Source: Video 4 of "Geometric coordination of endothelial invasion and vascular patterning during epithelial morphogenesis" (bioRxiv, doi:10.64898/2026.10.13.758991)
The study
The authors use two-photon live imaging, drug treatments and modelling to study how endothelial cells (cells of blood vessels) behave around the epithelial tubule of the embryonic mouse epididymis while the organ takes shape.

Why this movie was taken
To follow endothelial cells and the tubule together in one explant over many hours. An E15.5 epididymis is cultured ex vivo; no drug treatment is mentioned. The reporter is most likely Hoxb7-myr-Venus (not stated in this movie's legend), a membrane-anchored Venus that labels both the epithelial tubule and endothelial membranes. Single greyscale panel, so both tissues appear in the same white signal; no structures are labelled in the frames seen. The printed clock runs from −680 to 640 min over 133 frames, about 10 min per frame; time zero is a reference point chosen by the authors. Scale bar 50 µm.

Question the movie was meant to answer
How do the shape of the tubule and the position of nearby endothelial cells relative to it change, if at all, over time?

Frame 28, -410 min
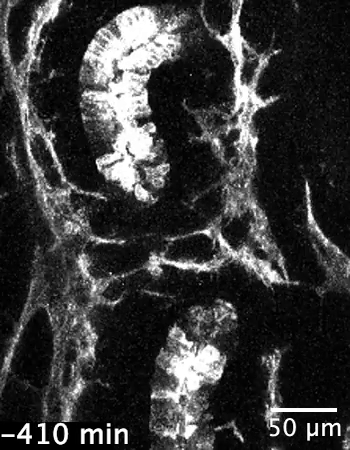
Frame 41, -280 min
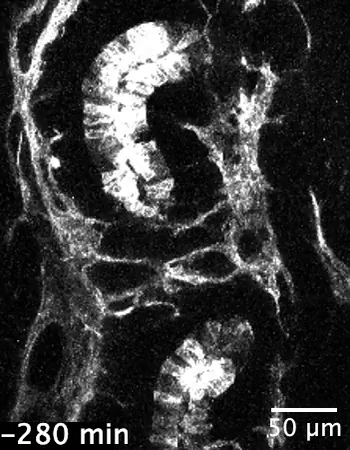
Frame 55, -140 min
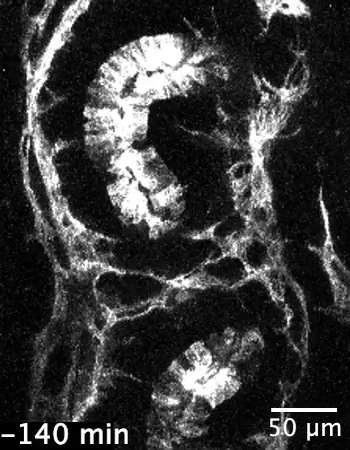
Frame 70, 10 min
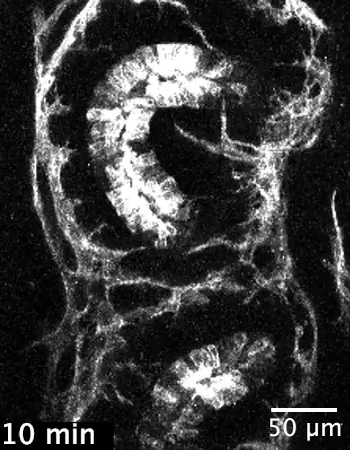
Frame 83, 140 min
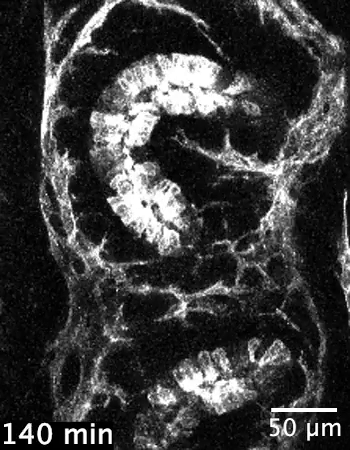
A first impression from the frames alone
The persistent endothelial sprout enters only the inside of the fold, after the fold has begun. Seen: the upper segment is already C-shaped by about -410 min. The sprout probes the hollow from about -380 min, falters near -190 min, and is a stable forked structure from about -90 to 10 min. Convex-side processes stay short over most of the same period, although the tract there is also within tens of micrometres. Inference: bending may create a preferred niche, through concentrated epithelial signal, altered matrix or available space, and the sprout may then occupy it. The order argues against this stable sprout being needed to start the bend, but earlier transient processes were already present and could matter. The movie cannot show cause.

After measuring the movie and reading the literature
Vessel sprout keeps pace with a folding tubule
In one mouse epididymis explant, a vessel sprout comes to fill the hollow of a folding tubule after the hollow has formed, but fine processes were already reaching to within about 25 micrometres of the tubule beforehand, and much of the sprout's lengthening is its base and the tubule moving apart.

What cannot be tested comes first. Nothing in these movies alters the fold or the sprout, so neither a niche nor any other cause can be shown, and one fold was measured.

The tubule of the embryonic epididymis bends while vessels creep in from the sides. The first reader saw a durable sprout fill the hollow of a bend after it had formed, saw little on the outer face, and suggested a preferred niche.

The durable sprout is real (1 of 1 fold). It stands in the hollow as a fork from about -120 to -80 min to the end. The hollow was about 20 um deep by -410 min and 46 um by 10 min. Fold before stable sprout holds here and in Video 7. When bending began cannot be told, because the upper bend starts partly outside the field.

'Enters' misleads. From the first frames fine processes from the same tract already reached towards a nearly straight stretch. The leading signal lay about 23-27 um from the epithelium for roughly ten hours, then 13-15 um. That last step, and a retreat of the thick front to 35 um before it, show active movement and count against a fixed distance. Over the movie the sprout lengthened from about 20 to 95 um (hand picks), mostly because its base and the tubule moved apart. In Video 7 the front did advance, about 60 to 35 um, so this point rests on one movie.

The outer face differs mainly in geometry. Vessels there began 34 um away and ended 19 um away. Several long processes ran along the tubule rather than at it. A vessel already close has no long radial path to cover. One rule, stay near the tubule, could cover both faces (inference); an inner niche is possible but unnecessary.

The source paper already holds the main result: fold depth rises while the front waits, approaches, stops and keeps its distance (N=3); vessel depletion does not prevent folding; distance is uncorrelated with curvature, though unsigned for side. In what I read it does not compare inner with outer face, or tip with base. Figures 2, 3, 5 and 7 were read only through legends and text. Its Fig. 4A clock runs 200 min ahead of the movie's.

The nearest independent paper opened, on kidney, shows vessels crossing epithelial bifurcation sites in fixed tissue. One cell at the front rounds up at frame 37 and is a pair by frame 39, probably dividing; one event shows no link to the falter.

Verdict: mostly the paper's own finding, with a modest geometric correction from one fold.

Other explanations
1. Concave niche (concentrated signal, matrix): about 20%. For: radial sprouts inside in Videos 4, 5 and 7; the tip ends slightly closer inside (14 um) than the convex median (19 um), and closes in only once the fold is deep. Against: processes at similar range before deep folding; no distance-curvature correlation; nearest convex process ends closer still, 7 um. Not excluded.
2. Passive drawing-out: tubule and tract separate and the arms grow round the sprout; about 35% as a contributor. For: tip approaches by about 10 um while tip-to-base length grows by about 75 um. Against: filopodial turnover, retreat and re-approach; MEK inhibition reduces extension.
3. Sprout needed to start the bend: under 5%. Sunitinib vessel depletion leaves curvature similar, but that was at E16.5, after folding began; early transient processes in this movie are not tested.
4. Focus or drift artefact: under 10% for the late sprout (over 70 consecutive frames); substantial for fold onset, early entry and the falter.
5. Tip-cell division explains the falter: about 15%. One cell rounds up at frame 37 and is a bright pair at frame 39, roughly 2 h before; timing only, n=1; zebrafish tip-cell filopodia are not markedly changed by division.

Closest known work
Nearest: the source preprint (opened), same event, order and follow-and-stop rule. Left as new: a side-to-side comparison and a tip-versus-base comparison on one fold.
Nearest independent paper: PMC5468301 (passages opened), embryonic kidney, endothelia form across the bifurcation site as the ureteric bud and cap mesenchyme split; same vessel entry into an epithelial cleft timed with morphogenesis; differs in organ, fixed tissue, and projections extending from the site.
PMC10264076 (passages opened): 3D vascular development of the epididymis; passages seen concern adult and postnatal networks, no live embryonic folding.
PMC4610218 (passages opened): zebrafish tip cells round up and divide with filopodial dynamics not markedly changed.
PMC12702683 (abstract only): tip cells with an extend-retract phase, then a directional phase; no epithelial fold.
PMC7873988 (title and abstract opening only): lung vasculature as driver or passenger in branching.

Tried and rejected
Global-threshold tubule segmentation took in bright vessel tract; replaced by a seeded mask. Nearest-pixel tip finder jumped to epithelial fragments and a shifting apex. Connected-component tip tracker lost the sprout after frame 77 and disagreed with hand picks; replaced by a connectivity-free measure at three thresholds, in a band centred on those hand picks. Spliced or repeated frames: frame differences are never near zero, 16-24 grey levels. Bleaching: mean intensity rises from 53 to 71, so late dim structures are slightly favoured and early gaps may be overestimated. Timing the first bend was abandoned because the upper bend starts outside the field. Straight-stretch comparison and 3D entry scoring could not be done on these files.

